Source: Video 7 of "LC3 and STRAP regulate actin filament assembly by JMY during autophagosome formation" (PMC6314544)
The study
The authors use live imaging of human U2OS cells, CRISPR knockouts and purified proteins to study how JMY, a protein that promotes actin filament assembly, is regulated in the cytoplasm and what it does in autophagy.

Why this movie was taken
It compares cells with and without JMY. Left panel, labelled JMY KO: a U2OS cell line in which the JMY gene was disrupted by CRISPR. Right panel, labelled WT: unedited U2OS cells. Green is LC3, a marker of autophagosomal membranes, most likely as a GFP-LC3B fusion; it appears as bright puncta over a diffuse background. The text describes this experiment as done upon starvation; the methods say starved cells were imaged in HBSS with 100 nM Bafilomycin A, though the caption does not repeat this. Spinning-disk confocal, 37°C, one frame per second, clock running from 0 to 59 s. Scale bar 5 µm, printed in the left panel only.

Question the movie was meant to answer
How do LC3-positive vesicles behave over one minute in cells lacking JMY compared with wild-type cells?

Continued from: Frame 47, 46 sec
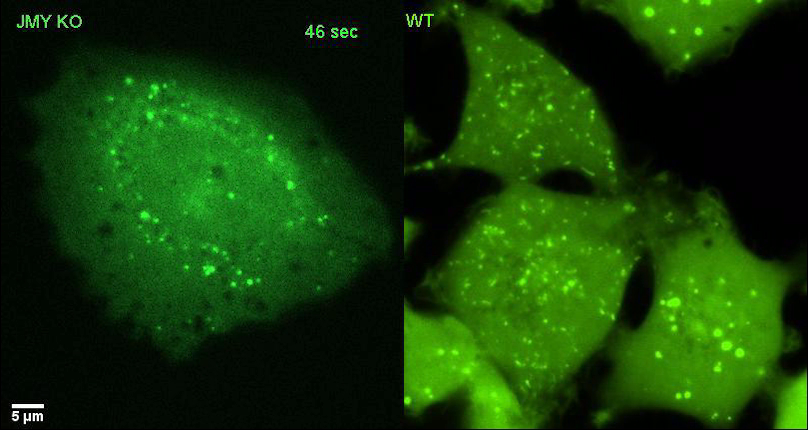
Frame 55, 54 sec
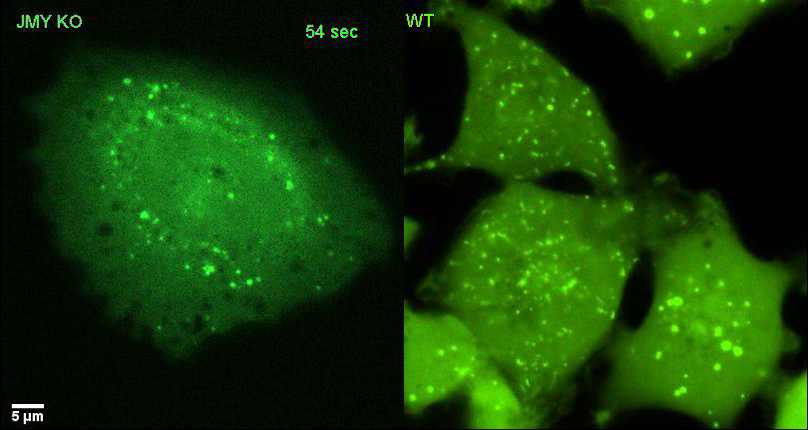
Wild-type LC3 vesicles regroup and reverse over these eight seconds. In the cell with large vesicles, the vesicle that had run outward comes back by about 1.5 µm between 48 and 50 s, so that excursion was not committed either. A member below the big clump moves down onto the next vesicle and the two become one compact spot, which could be docking or overlap. The lower-margin pair draws together and turns, ending almost in contact, as loosely associated vesicles would. The big clump opens into rounder units with the satellite beside them, so its members remain distinct. The left-flank doublet stays put.

In the central cell, the upper rod cluster stretches into a thin curved line, as it did near 28 s. A recurring line fits vesicles or tubules aligning along a track, though focus could contribute. The tip rods also change spacing, so they are not rigidly anchored. Short motor pulls or actin pushes could drive each change.

The knockout's ring vesicles still match, with mostly sub-micrometre shifts and its peripheral doublet separable. That agrees with less rearrangement without JMY. Easier matching is not a full explanation, because the large-vesicle wild-type cell also has round, well-spaced vesicles and still moves more.

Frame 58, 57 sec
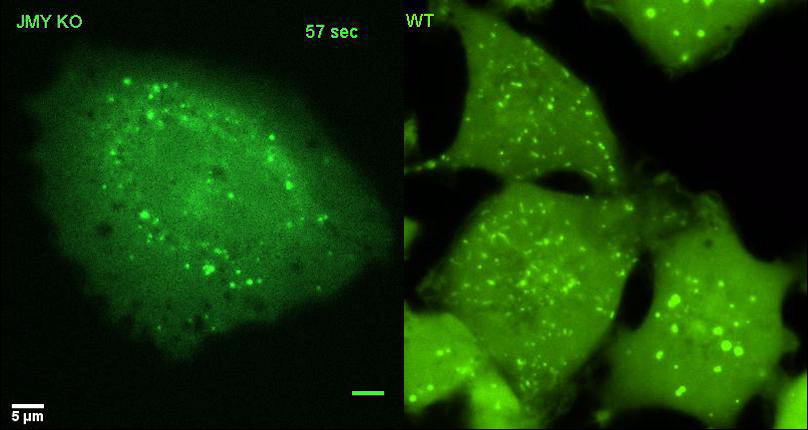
A fast LC3 run breaks an otherwise local interval in wild type. In the cell with large vesicles, a small vesicle that barely moves until 56 s covers about 2 µm within the next second, heading inward from the lower margin. That speed suits a microtubule motor, probably dynein, better than actin pushing. The clump's outer satellite also moves away from it by more than a micrometre, mostly after 56 s, while the clump draws compact again and the lower-margin pair remains nearly in contact. Single vesicles therefore move while their neighbours stay tethered.

In the central cell, the thin curved line at the upper rod cluster persists throughout, bending and reaching slightly farther inward by 57 s. Persistence through changing shape makes a passing focus artefact less likely. It fits a flexible tubule or small vesicles held along a track, pulled by motors or pushed by actin.

In the bright neighbouring cell, a smaller vesicle moves just under a micrometre toward a larger one, mostly between 54 and 55 s, and then nearly touches it. Both stay distinct, so fusion is not shown.

The knockout ring vesicles still match one to one, with sub-micrometre jostling, in agreement with less motility without JMY.

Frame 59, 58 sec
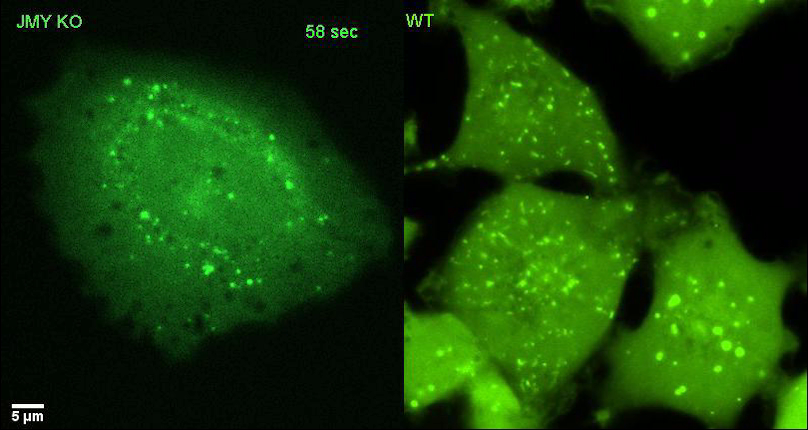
The curved LC3 line at the upper rod cluster of the central wild-type cell stays whole through this second, straightening slightly while its inner end keeps its place. The punctum beside its outer end remains a separate, neighbouring structure. A line nearly 3 µm long that changes curvature without breaking fits one flexible tubule, or vesicles held in a row along a track; continuity in the image cannot tell these apart. Motor pulls or actin pushes could each bend it, and nothing here shows membrane scission.

Nearby, the tip puncta and rods largely hold position. In the cell with large vesicles, the small vesicle that ran inward slows to a step of about half a micrometre, while the biggest clump, its satellite and the lower-margin pair are paused.

The knockout vesicles match one to one with slight jostling, adding little about JMY.

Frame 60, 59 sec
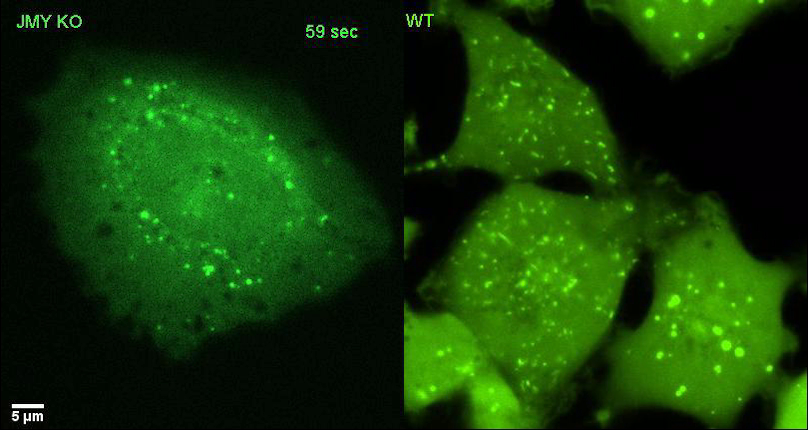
A small wild-type LC3 vesicle resumes its run as the minute ends. In the cell with large vesicles, it steps another 1.5 µm and lies close beside the left-flank doublet, having covered about 4 µm since 56 s with a slow second between two fast ones. Such stop-and-go inward travel suits a microtubule motor, probably dynein, though actin help remains possible; whether it will dock there cannot be seen. Below the big clump, the spot formed when two vesicles came together by 54 s resolves into two again, so they had not fused. Another punctum near the clump shifts about a micrometre, while the clump itself stays anchored. A vesicle near the outer margin sharpens abruptly, probably by moving into focus.

In the central cell, the curved LC3 line becomes a nearly straight, continuous rod, as a flexible tubule or a realigning row of vesicles would.

The knockout ring vesicles largely match, with slight jostling. Over the minute, few of its vesicles stray more than a micrometre, against roughly half in the wild-type cells, which fits JMY promoting vesicle motility. One knockout cell cannot establish that.

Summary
Starved U2OS cells enclose cytoplasm in autophagosomes, whose LC3-bearing membranes form the puncta; microtubule motors and actin can both move them. At 0 s both genotypes carried puncta, so JMY is not needed for these to form, although other work found less lipidated LC3 after JMY depletion (PMC4532831). The knockout's vesicles were mostly compact and ringed the probable nucleus, and that ring persisted to 59 s. Wild-type vesicles alternated pauses with runs: about 5 µm inward at 1–4 s, a large vesicle moving nearly 6 µm at 20–28 s and about 2.5 µm at 41–44 s, about 3 µm outward at 41–44 s, and about 4 µm inward at 56–59 s. Direction often reversed. Vesicles also changed partners: one left a larger neighbour at 8 s, joined another by 11 s and travelled with it as a doublet. Clusters opened and closed without proven fusion or fission. The fastest runs suit microtubule motors; slower moves could be actin-driven. Neither filament is labelled, so the forces remain inferred.

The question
Largely, for these cells. Over one minute, wild-type LC3 vesicles moved more and changed neighbours more often. The typical vesicle shifted about 0.14 µm in 10 s in the knockout and 0.4–0.5 µm in three wild-type cells; about 9% of knockout tracks strayed more than 1 µm, against 42–68%. Crowding does not explain this, since the large-vesicle wild-type cell has fewer puncta per area than the knockout and still moved more. Motility is reduced rather than abolished: a knockout punctum ran inward at 6–11 s and stepped again at 36–37 s, and a second stepped at 37–38 s. In the paper's Video 6, LC3 vesicles in a cell with tagged JMY and the Arp2/3 inhibitor CK666 rearrange far less than in its untreated counterpart, which supports a need for branched actin. The contrast fits JMY promoting motility, but there is one knockout cell, and JMY restoration with many cells is needed.

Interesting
1. Two wild-type cells contain LC3 rods and a recurring curved line (27–31, 50–59 s) that bends without breaking at 57–59 s, whereas the knockout has mostly round puncta. JMY-driven actin might shape tubules, but aligned vesicles are equally possible. The shapes are fairly certain, their cause is not. Super-resolution or correlative electron microscopy, with JMY rescue, would test this.

2. The faint knockout punctum outside the ring travels inward about 5 µm between 0 and 59 s, in two runs separated by a 25-second halt. Its identity is well supported by frame-by-frame tracking. Transport itself may therefore not need JMY, which could instead help vesicles start moving or break free; that is a guess. Tracking run frequency, speed and length with dynein inhibition, nocodazole or CK666 would test it.

3. Wild-type neighbours differ: some hold many small puncta and rods, others fewer large, round vesicles. These could be different autophagic stages, lysosome fusion or swelling, or LC3 expression levels. The difference is clear, its meaning is a guess. Co-imaging LAMP1 and an early marker such as WIPI2, with and without Bafilomycin and at matched expression, would separate these.

